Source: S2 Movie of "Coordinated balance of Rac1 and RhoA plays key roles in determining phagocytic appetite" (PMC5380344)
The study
The authors use FRET biosensors in cultured phagocytes to follow the activity of the small GTPases Rac1 and RhoA during the uptake of apoptotic cells. The phagocytes are L/Stab-2 cells, an L cell line stably expressing the phosphatidylserine receptor stabilin-2.

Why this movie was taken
It is the comparison condition for a movie with apoptotic thymocytes. An L/Stab-2 cell expressing the membrane-targeted Raichu-Rac1 probe is filmed after fresh (not apoptosis-induced) mouse thymocytes are added. One panel shows the FRET/CFP ratio in pseudocolour, from blue (low Rac1 activity) to red (high), in intensity-modulated display, so brightness also reflects signal intensity. Thymocytes carry no probe. The companion movie was taken every 30 s; the interval here is not stated, and there is no printed clock or scale bar. Identification rests on file order and caption; no label in the frames confirms the treatment.

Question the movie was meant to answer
Does Rac1 activity in the phagocyte change after fresh thymocytes are added, and if so, when and where?

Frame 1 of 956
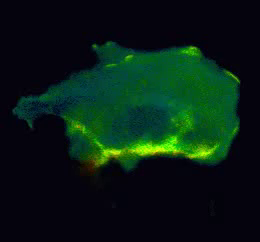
The subject is a single L/Stab-2 phagocyte, a fibroblast-like cell made able to bind phosphatidylserine through stabilin-2. In phagocytes generally, engaging an apoptotic target leads to GTP loading of Rac1, which drives Arp2/3-dependent actin assembly and pushes membrane around the prey. The Raichu probe reports this as a higher FRET/CFP ratio when its Rac1 binds its PAK-derived domain. Healthy thymocytes keep most phosphatidylserine on the inner leaflet, so this control asks whether contact alone, without that ligand, changes Rac1 activity. Thymocytes carry no probe, so I cannot tell whether any are touching the cell yet.

The cell is already well spread, with a narrow extension at one end, and Rac1 activity is not uniform. Most of the cell body reads low to intermediate, and the extension is among the lowest. The ratio is highest along the margin nearest the dim nucleus, with small patches at other edges. This is probably basal Rac1 signalling tied to adhesion and ruffling, although folded or thicker membrane would also brighten this margin. The highest reading, at a dim fringe beside a small protrusion, is less trustworthy because weak signal makes ratios noisy. A juxtanuclear patch may be probe on internal membranes. Any thymocyte response must exceed this uneven baseline.

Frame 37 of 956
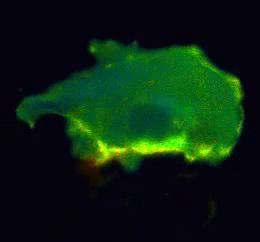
The phagocyte's Rac1 reading jumps everywhere at once, at the second recorded image (frame 5). Body, extension, nuclear area and margins all rise within a single time point, and by the end of the interval body and extension have both given back about half of the rise, with no region clearly leading. A signal spreading from a contact site would not look like this. Faint signal outside the cell rises and fades with it, and the companion cell given apoptotic thymocytes makes an equally abrupt jump at the same image. The jump therefore probably comes from handling, cell addition or acquisition rather than from phosphatidylserine, although a brief real Rac1 pulse on disturbance is possible.

The free edge is remodelled at the same time, most clearly at the end opposite the narrow extension. There a thin strip of raised Rac1 reading widens and lengthens along the margin, and new patches appear at the neighbouring corner as the outline shifts slightly outward. This is probably ruffling or lamellipodial activity, with Rac1 supporting branched actin assembly, though folded membrane could add brightness. The margin near the nucleus stays high throughout. No cup or rounded indentation marks a thymocyte, so I cannot link either change to contact.

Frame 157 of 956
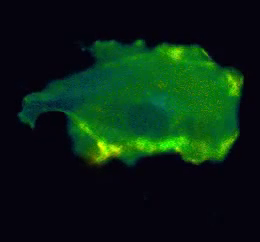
The phagocyte finishes losing its early cell-wide Rac1 rise and, near the end of the interval, starts another. Body, nuclear area and extension return to about their starting level by roughly frame 75-100, then the ratio begins to climb again in all of them from about frame 140, while overall brightness is flat or falling. It is too early to tell whether this second rise will last.

Ruffling continues throughout at the broad end opposite the extension, and patches of high Rac1 reading come and go with the moving edge. A thin line of raised ratio first traces the upper shoulder, then the edge draws in and the signal thickens into a broad patch. That patch later weakens and ends up set back behind a thin new lamella. The corners on either side brighten and fade at different times, while the margin between them drops to low. This looks like repeated local cycles of Rac1-supported protrusion, fold-back and retraction, although folding alone would brighten the patches.

A shallow notch opens between two of these ruffles, is briefly spanned by a thin strand, and opens again. A thymocyte could be pressing there, but no closed cup forms, so edge retraction is at least as likely. The margin near the nucleus remains high but becomes patchier. The dim high-ratio fringe shrinks as the faint signal outside the cell fades, which supports a background contribution to it.

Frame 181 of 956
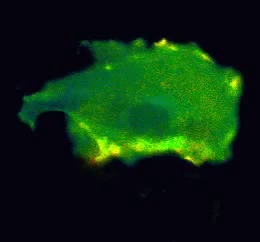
The phagocyte raises its Rac1 reading across the whole cell, in the main event of this interval. Body, nuclear area, broad end and extension all climb together over a few successive images, with no site leading, although the extension stays the lowest. The ratio was already rising before the cell brightened, so brightness alone does not explain it. A cell-wide increase in Rac1 activity is possible. A shift in background or channel balance could do the same: the dim fringe outside the margin reads higher too, although the faint specks farther out brighten at low ratio. No spread from a contact point is visible.

At the broad end Rac1 activity also shifts outward to the very edge. The patch that sat behind the upper lamella disperses, and a narrow, stronger patch then appears on the rim just beyond it. Along the neighbouring shoulder the thin line thickens, and the patch at the next corner condenses. The lower corner instead draws in as its patch weakens. This fits the local cycling described before, probably new Rac1-supported ruffles replacing old ones, with folded membrane adding signal.

A small bright spot appears near the base of the extension, perhaps a tiny ruffle or vesicle. No cup or rounded indentation forms there or at the rim, so nothing ties these changes to thymocyte contact.

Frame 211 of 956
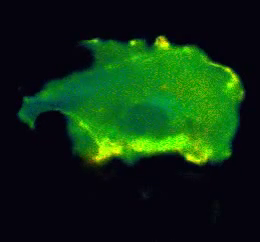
The phagocyte pushes a new lamella out between the upper shoulder and the neighbouring corner, filling the shallow dip that separated them. As the shoulder's thick line of high Rac1 reading fades, a thin line appears along the new edge and joins the corner patch, with lower-ratio cytoplasm just behind it. This fits Rac1 activity concentrating at an advancing actin-rich edge. Upfolded membrane could still brighten the rim, especially where it later thickens at the corner.

The patch on the upper rim rounds into a small outward knob, probably a ruffle curling up, and two smaller points farther toward the extension brighten. The lower ruffle beyond the nuclear margin spreads into a curved rim, while the adjacent side edge dims. The spot near the extension's base nearly vanishes, so it was short-lived.

The body keeps the raised ratio it reached in the previous interval but does not rise further, and the extension does not rise either, so these edge changes are local and the cell-wide rise has reached a plateau. The new edge bulges outward rather than cupping a target, and gives no sign of thymocyte engulfment.

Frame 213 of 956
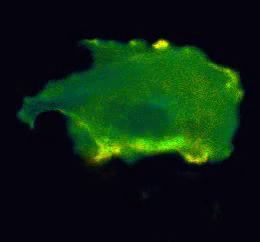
The phagocyte's Rac1 pattern barely changes here. The body, nucleus and extension all dim together in one abrupt step, while the outline and most ratio hues stay nearly the same. In this display brightness follows probe signal, so the dimming is not evidence that Rac1 switched off. A focus or illumination shift is the likeliest cause, since a real loss of activity should lower the ratio itself.

The small knob on the upper rim is the exception. It flattens and settles against the cell, staying bright with a high ratio as its surroundings darken. This is probably the curled ruffle folding back onto the rim, with stacked membrane keeping its signal strong; Rac1 may still be active there, but a focal change could also alter its shape. The line along the new lamella persists more faintly, as does the band near the nucleus. No cup forms, so nothing here indicates a response to a thymocyte.

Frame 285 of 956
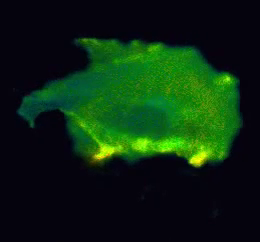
The phagocyte is ending one round of ruffling at its broad end. The new lamella between shoulder and corner did not last: its thin line of high Rac1 reading gathers into a compact corner patch while the edge beside it draws back and the dip reopens. The patch peaks as the line collapses, then shrinks and its ratio falls. This fits a ruffle folding back as Rac1-supported actin assembly declines; bunched membrane probably adds to the peak.

The upper-rim knob stays strong at first, then fades nearly into the rim. Its ratio falls too, so less stacked membrane alone is not a full explanation, and local Rac1 activity has probably dropped.

The lower ruffle does the opposite, its curved rim sharpening, then closing into a dense high-ratio patch. It might be a macropinocytic-type fold, but no rounded target-sized void or internalised vesicle appears. The nuclear margin stays high and the extension low. These staggered local changes still show no thymocyte-linked rise.

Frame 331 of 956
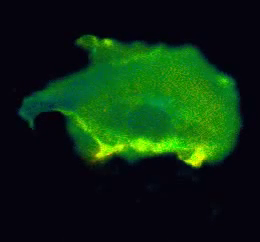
The phagocyte reopens its lower ruffle, so the dense patch was not a finished closure. A thin, high-ratio rim now arcs from the patch back to the nuclear margin and frames a small, lower-ratio pocket, most clearly in the second half of the interval. This is probably a thin lamella with Rac1-supported actin assembly at its curled edge, though folded membrane would brighten the rim too. The pocket is about a third of the nucleus's width, close to the relative size of the red cells that L/Stab-2 cells take up in another movie of this study, so size does not exclude a thymocyte. The open, changing outline fits a macropinocytic-type fold better, but contact cannot be excluded.

On the upper projection nearest the extension, a high-ratio spot appears near the tip. The signal then shifts along the rim toward the body, and the tip swells into a small rim-lit lobe, suggesting a new ruffle.

The corner patch keeps fading and the broad edge rounds out smoothly with a low ratio. Body and extension hold steady, so Rac1 shows no new cell-wide response.

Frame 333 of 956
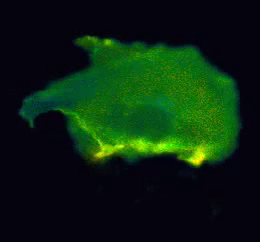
The phagocyte's overall Rac1 pattern holds, while its edge ruffles change shape slightly. Body, nucleus and nuclear margin dim together in one abrupt step with little change in ratio, much as at the earlier dimming step. A focus or illumination shift, or a short gap in filming, explains this better than cell-wide Rac1 inactivation.

The ruffles change unequally. The corner patch flattens into a faint line along the edge, probably the last of that fold relaxing as local Rac1 signalling wanes, although lost focus could exaggerate the drop. The small lobe near the extension also flattens and loses its clear rim. The lower ruffle instead keeps a dense patch whose ratio holds or rises slightly as its surroundings dim, so Rac1 probably remains active there, with stacked membrane adding brightness. Its pocket is shallower but has not closed around anything, so there is still no sign of a thymocyte being taken up.

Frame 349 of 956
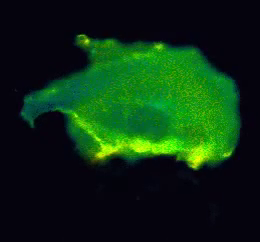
The phagocyte starts fresh small ruffles at separate points on its edge while older ones wane. At the tip of the upper projection, the flattened lobe draws into a tight ring of high Rac1 reading around a lower-ratio centre. This is probably a ruffle curling into a small cup, with Rac1 supporting actin assembly at its lip and folded membrane adding signal. It is about a quarter of the nucleus's width, a little small for a whole thymocyte, but without a scale bar size alone cannot exclude an unlabelled target or fragment there.

A spot appears on the upper rim, and a thin line at the lower corner of the broad end thickens into a patch. The last line at the opposite corner disappears. The lower ruffle's patch broadens and pushes slightly outward, but its peak ratio eases, so its Rac1 activity is probably spreading or declining.

The body, nucleus and nuclear margin regain brightness without a clear body-wide ratio rise. That supports the earlier dimming being optical and argues against a new cell-wide Rac1 response.

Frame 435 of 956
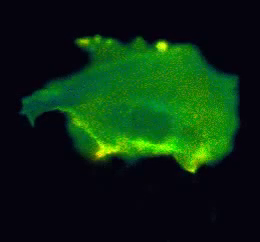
The phagocyte runs another round of staggered, local ruffling, and Rac1 activity again follows individual edge sites. At the lower corner of the broad end, the high-ratio line thickens into a patch, then disperses into the cytoplasm, probably a ruffle folding back as local Rac1 signalling declines. The neighbouring lower ruffle extends into a pointed projection while its strong patch thins. The upper corner also sharpens outward, yet stays low in ratio, so not every protrusion here carries a strong Rac1 reading.

At the upper projection, the ring collapses into a solid spot, flattens and fades, which supports a transient fold over a cup around prey. Small points appear beside it. Farther along the rim, a weak bump quickly rounds into a bright, high-ratio knob late on. It lacks the dark centre expected of membrane wrapped around an unlabelled thymocyte, so a curled ruffle is likelier.

The nuclear margin becomes thinner and weaker, except at its end nearest the extension, while the body shows no sustained rise.

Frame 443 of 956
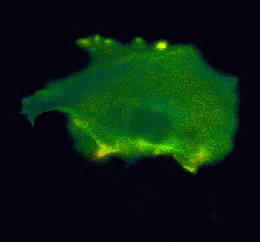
The phagocyte keeps its Rac1 pattern essentially unchanged: the body, nucleus and extension dim together by about a fifth while their ratios and the cell outline hold. Several such step-like dimmings have occurred, and the earlier ones left the ratio intact too, so a focus or illumination shift is again likelier than Rac1 switching off.

The small edge ruffles resist the dimming. The knob on the upper rim flattens slightly but keeps a high ratio, and the bump beside it and the points on the upper projection stand out more sharply. They are probably compact membrane folds with some local Rac1 activity, although a focal plane nearer the folds would also sharpen them. The lower projection keeps a high-ratio line at its tip, so its ruffle has not yet collapsed. The nuclear margin looks patchier but stays highest at the end nearest the extension. No cup or new indentation forms, so there is still no thymocyte-linked Rac1 response.

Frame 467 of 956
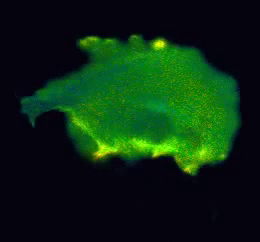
The phagocyte keeps building small ruffles at separate edge sites, with Rac1 activity highest at some of their tips. On the upper rim, the weak bump beside the knob swells into a rounded lobe with a thin raised-ratio cap over a lower-ratio interior, probably a lamella pushing outward with Rac1-supported actin assembly at its lip. The knob also enlarges and stays high. On the upper projection, separate points merge into one continuous rim, as if neighbouring folds joined.

The lower projection broadens and blunts as its tip line condenses into a spot, while the patch behind it loses ratio, so that ruffle is probably folding back. A new small spot appears late at the lower corner of the broad end. The upper corner rounds off and the dip beside it fills slightly, both at low ratio.

The body and nuclear margin regain brightness with little ratio change, again favouring an optical cause for the dimming. The lobe still contains probe and encloses nothing, so no thymocyte uptake is evident.

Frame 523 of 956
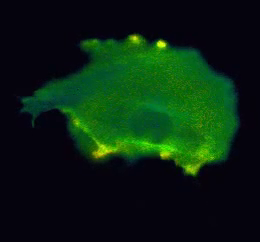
The phagocyte repeats its ruffling at one site on the upper rim, where local Rac1 activity appears to rise and fall more than once. The lobe first contracts into a small high-ratio spot, pushes out again at lower ratio, then flattens into a bright strip and ends as a low bump with a high-ratio tip. This fits rapid rounds of protrusion and fold-back, though stacked membrane would brighten the folded stages. The knob next to it spreads along the rim, then condenses but stays high, while the upper projection's rim fades.

The nuclear margin narrows from a broad high-ratio band to a thin line, leaving a compact spot at the edge near the lower projection. A fold or ridge may be flattening as local Rac1 activity declines, but the body also dims gradually and the nuclear outline sharpens, so a focus shift could contribute. The lower projection narrows at its base with raised signal in its tip.

The body shows no ratio rise, and no cup forms, so nothing here points to a thymocyte response.

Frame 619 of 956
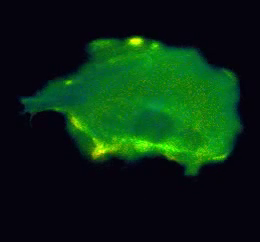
The phagocyte hands its strongest upper-rim Rac1 activity from one ruffle to its neighbour. The low bump pulls into a dense, high-ratio knob early on and then persists, while the older knob shrinks to a weak point. Their opposite courses argue for local Rac1 control over a focus change, though folded membrane adds to the new knob's brightness.

The extension starts to pull free at its tip. Its downward spur thins, separates into an isolated stub and ends as a faint strand, while other fine strands fringe the end. These look like retraction fibres left on the substrate, consistent with a trailing, low-Rac1 region losing adhesion.

The lower projection loses its high ratio early but remains as a blunt stalk, so its shape outlasts the Rac1 signal that accompanied its ruffling. The compact spot between it and the nuclear margin also flattens away. Late on, thin raised-ratio lines appear at both corners of the broad end, and a small spot appears on the extension's upper edge, probably new ruffles starting.

The nuclear margin broadens again as the body regains brightness, so its earlier thinning was probably partly optical. The body shows no new ratio rise, and no cup forms around a target, so Rac1 shows no thymocyte-linked response.

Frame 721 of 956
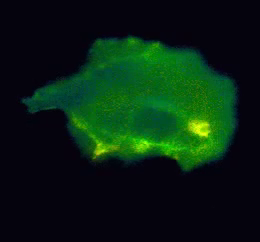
The phagocyte switches its strongest Rac1 activity from the edge to a site within the cell body, beside the nucleus. A thin raised-ratio line first forms along the outer rim of a dim, round area about half the nucleus's width, then grows steadily into a compact, high-ratio patch with a small lower-ratio pocket. It brightens while the rest of the cell dims, so a general optical drift does not explain it.

This is probably a dorsal ruffle or macropinocytic-type cup with Rac1-supported actin assembly, though stacked membrane or probe on internal vesicles could contribute. The dim area was already there well before the patch, and it stays visible on the nuclear side as the patch grows outward from it, so the patch is not wrapping it. A long-standing vacuole or thin spot fits it better than a newly landed thymocyte. The patch itself is still the first plausible contact-linked candidate, because an unlabelled target above it would not show, but I see no target or uptake.

The edge meanwhile quiets: both corner lines peak briefly and fade, the upper-rim knob loses ratio, and the lower stalk merges into a broader, lower-ratio corner. The body shows no new ratio rise.

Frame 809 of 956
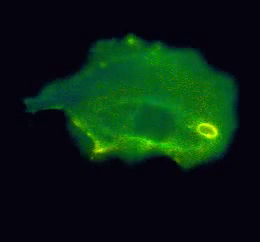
The phagocyte organises the Rac1-active site beside its nucleus into a closed ring. The patch first opens into a thick ring, contracts into a ragged, star-like cluster with a small pocket, then reopens fairly quickly as a smooth oval with a thin, high-ratio wall, farther from the nucleus by about a fifth of the nucleus's width. The ragged spikes were probably membrane folds gathered around a cup, with Rac1-supported actin assembly in its wall. Membrane seen edge-on also adds brightness, so part of the sharp outline may be geometry.

The collapse and reopening fit a dorsal ruffle or macropinocytic cup becoming a large vesicle better than steady wrapping around a firm target. However, the oval is about half the nucleus's width, which could accommodate a thymocyte, and a single plane cannot show whether it is sealed or occupied.

Elsewhere, the patch on the nuclear margin thins to a line and the upper-rim knob spreads, then recondenses. The body shows no new ratio rise, so any response is local.

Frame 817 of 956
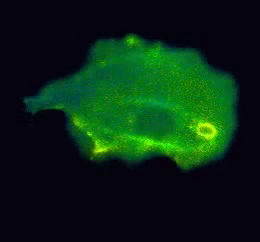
The phagocyte keeps its Rac1-active ring intact, but the compartment becomes slightly shorter and rounder and makes a first small shift back toward the nucleus, while its smooth thin wall turns thicker and more ragged. The wall's ratio is nearly unchanged and the interior still carries a lower-ratio signal. This fits a pliable macropinocytic-type cup or new vesicle. The persistent high ratio gives no sign yet of the Rac1 shut-off that accompanies completion of macropinosomes (PMC4179697) and of large phagosomes (PMC4634337) in macrophages. A thymocyte inside remains possible, since the target would be unlabelled.

The body brightens by about a sixth at the same time, and the ridges on both sides of the nucleus stand out more, with little consistent ratio change. A focus or illumination shift is therefore likely, and it probably explains much of the wall's thickening. The outline barely moves and the edge ruffles largely hold, so there is still no new cell-wide Rac1 response.

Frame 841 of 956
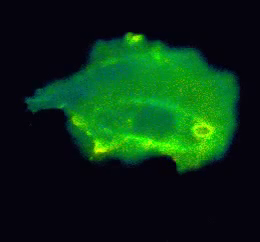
The phagocyte keeps its Rac1-active compartment open but changes its shape, while a separate ruffle on the upper rim grows. The ring beside the nucleus flattens into a slightly elongated oval and keeps edging toward the nucleus. Its wall is still well above the surrounding cytoplasm, but its ratio starts to ease and its outer border becomes more diffuse, so Rac1 there may be beginning to decline, although defocus would blend the wall with its surroundings too. The soft shape suits a macropinocytic-type cup or vesicle better than membrane held tightly around a firm target, and the inward shift might be early transport. Neither rules out an unlabelled thymocyte or proves closure.

The upper-rim knob pushes outward in the second half of the interval, and its ratio rises as it develops a lobed, high-ratio tip. Rac1-supported actin assembly is probably renewing that ruffle, with folded membrane adding signal. Nearby, a spot at the base of the upper projection lengthens into a faint ridge.

The body and nuclear margin brighten too, but the body, nucleus and extension show no ratio rise, so optics or thickness explain this better than cell-wide Rac1 activation.

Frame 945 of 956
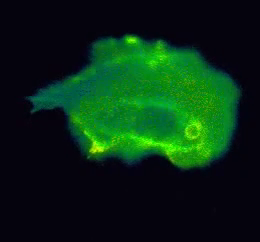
The phagocyte's ring-walled compartment now behaves more like a sealed macropinosome moving inward. It shrinks to roughly two-fifths of the nucleus's width, rounds up and shifts toward the nucleus by about a fifth of the nucleus's width, which supports the earlier guess of inward transport. Its wall thins and fades to little above the cytoplasm about midway (near frame 895), then sharpens again at a lower peak ratio than at the start. Rac1 activity on it has probably declined without switching off, although focus could explain the dip and partial return. Shrinkage suits a fluid-filled vesicle better than a firm thymocyte, but an unlabelled target inside still cannot be excluded. Loss of Rac1 activity after closure is known from both macropinosomes and phagosomes, so the decline does not tell them apart.

The upper-rim knob loses its lobed tip and flattens as its ratio falls, so the Rac1 renewal there was brief. The older rim site next to it, on the broad-end side, instead extends inward as a brightening, moderately raised streak that separates into patches, probably small folds. At the broad end, the dip below the upper shoulder fills at low ratio, and the pointed lower corner rounds off. The body shows no further ratio rise.

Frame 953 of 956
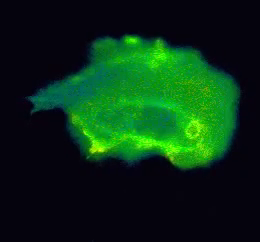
The phagocyte holds its Rac1 pattern nearly steady as filming ends. The ring-walled compartment stays beside the nucleus with little further shrinkage or inward movement, and its wall keeps a raised ratio but looks thicker and more ragged. Body, nucleus and nuclear margin brighten together by about a tenth with little change in ratio, so a focus or illumination shift probably explains much of that blurring, as it probably did when the ring first roughened. The compartment remains most like a macropinosome with some Rac1 activity left on it, though its contents are unknown.

Near the upper rim, the separate patches blend into one, perhaps small folds merging, while the rim knob barely changes.

Across the movie, Rac1 activity rose and fell at individual ruffles and this compartment. On top of that, the whole-cell reading made a brief jump at the start and a second rise around frames 140-180 that has only partly eased and still leaves body, nuclear area and extension above frame 1. Neither rise spread from a contact site. Because no thymocyte was visible, the movie cannot show whether contact occurred or when.

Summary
Rac1 supports branched actin assembly, which pushes membrane into ruffles and, around a target, into a cup. This L/Stab-2 phagocyte begins with uneven Rac1 activity: highest along the nuclear margin, low in the extension (frame 1). Its whole-cell reading then changes twice. It jumps everywhere at the second recorded image (frame 5) and returns to baseline by about frame 75-100. It climbs again over roughly frames 140-180, everywhere together, and only partly eases by 953. Meanwhile, through frames 37-619, separate edge sites probably ruffle, fold back and quieten on their own schedules, as at the corner line and rim knob in frame 213 and the rim in frame 435. From frames 619 to 721, a high-ratio patch grows beside the nucleus. It becomes a ring by 809, then shrinks and moves toward the nucleus by 945, most like a macropinosome. Its wall ratio falls but remains raised at 953. The extension slowly shortens, shedding thin strands at its tip (frames 523-619). The movie holds about 120 recorded images, each repeated for about eight frames; if they were taken every 30 s, like the companion of the same length, it spans about an hour.

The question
The movie answers only partly. Rac1 activity does change, locally at ruffles (frames 213, 285, 435) and at the compartment beside the nucleus (721-953), and cell-wide in the two rises above. The first is shared by faint signal outside the cell and by the companion given apoptotic thymocytes, which jumps at the same image. Handling, cell addition or acquisition probably explains it. The second cannot be put down to brightness, because it begins before the cell brightens and later dimmings of up to a quarter leave the ratio unchanged. It could be a real, delayed rise or a change in background or channel balance. Neither spreads from a contact site. In the apoptotic companion the reading does not fall back after the jump: it climbs further, about half the cell area reaches the top of the display scale, and it stays high. Here almost none does. That fits a weaker response to fresh thymocytes, but it is one cell per condition and the two display scales may differ. No thymocyte, contact or addition time is visible, so absence of a response to contact is not demonstrated. The compartment could conceivably hold an unlabelled thymocyte.

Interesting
First, the ring beside the nucleus loses much of its raised ratio as it shrinks, but not all (809-953). In macrophages Rac1 must be switched off to complete macropinosomes (PMC4179697), and Rac/Cdc42 inactivation accompanies completion of large phagosomes (PMC4634337), so the residue might mean incomplete sealing or slow inactivation. I am moderately confident it is a macropinosome, but not of closure. Fluorescent dextran, labelled thymocytes and z-stacks would reveal its contents and sealing; a Rac1-binding-dead probe would test the ratio.

Second, the cell-wide rise at frames 140-180 lifts body, nuclear area and extension together. A soluble cue from added cells or medium could raise Rac1 without contact, but this is speculative. Adding medium alone, filming before and after addition, and a binding-dead probe would separate Rac1 from optics.

Third, neighbouring edge sites cycle independently, some protruding at low ratio (the upper corner in 435), while the extension stays low in Rac1 and retracts. Local Rac1 activators may time each ruffle, other GTPases such as Cdc42 might support low-Rac1 protrusion, and RhoA might contract the extension as a rear. Independence is fairly clear; the mechanisms are guesses. A membrane-volume marker, Cdc42 and RhoA probes, local Rac1 photoinhibition and ROCK inhibition would test them.

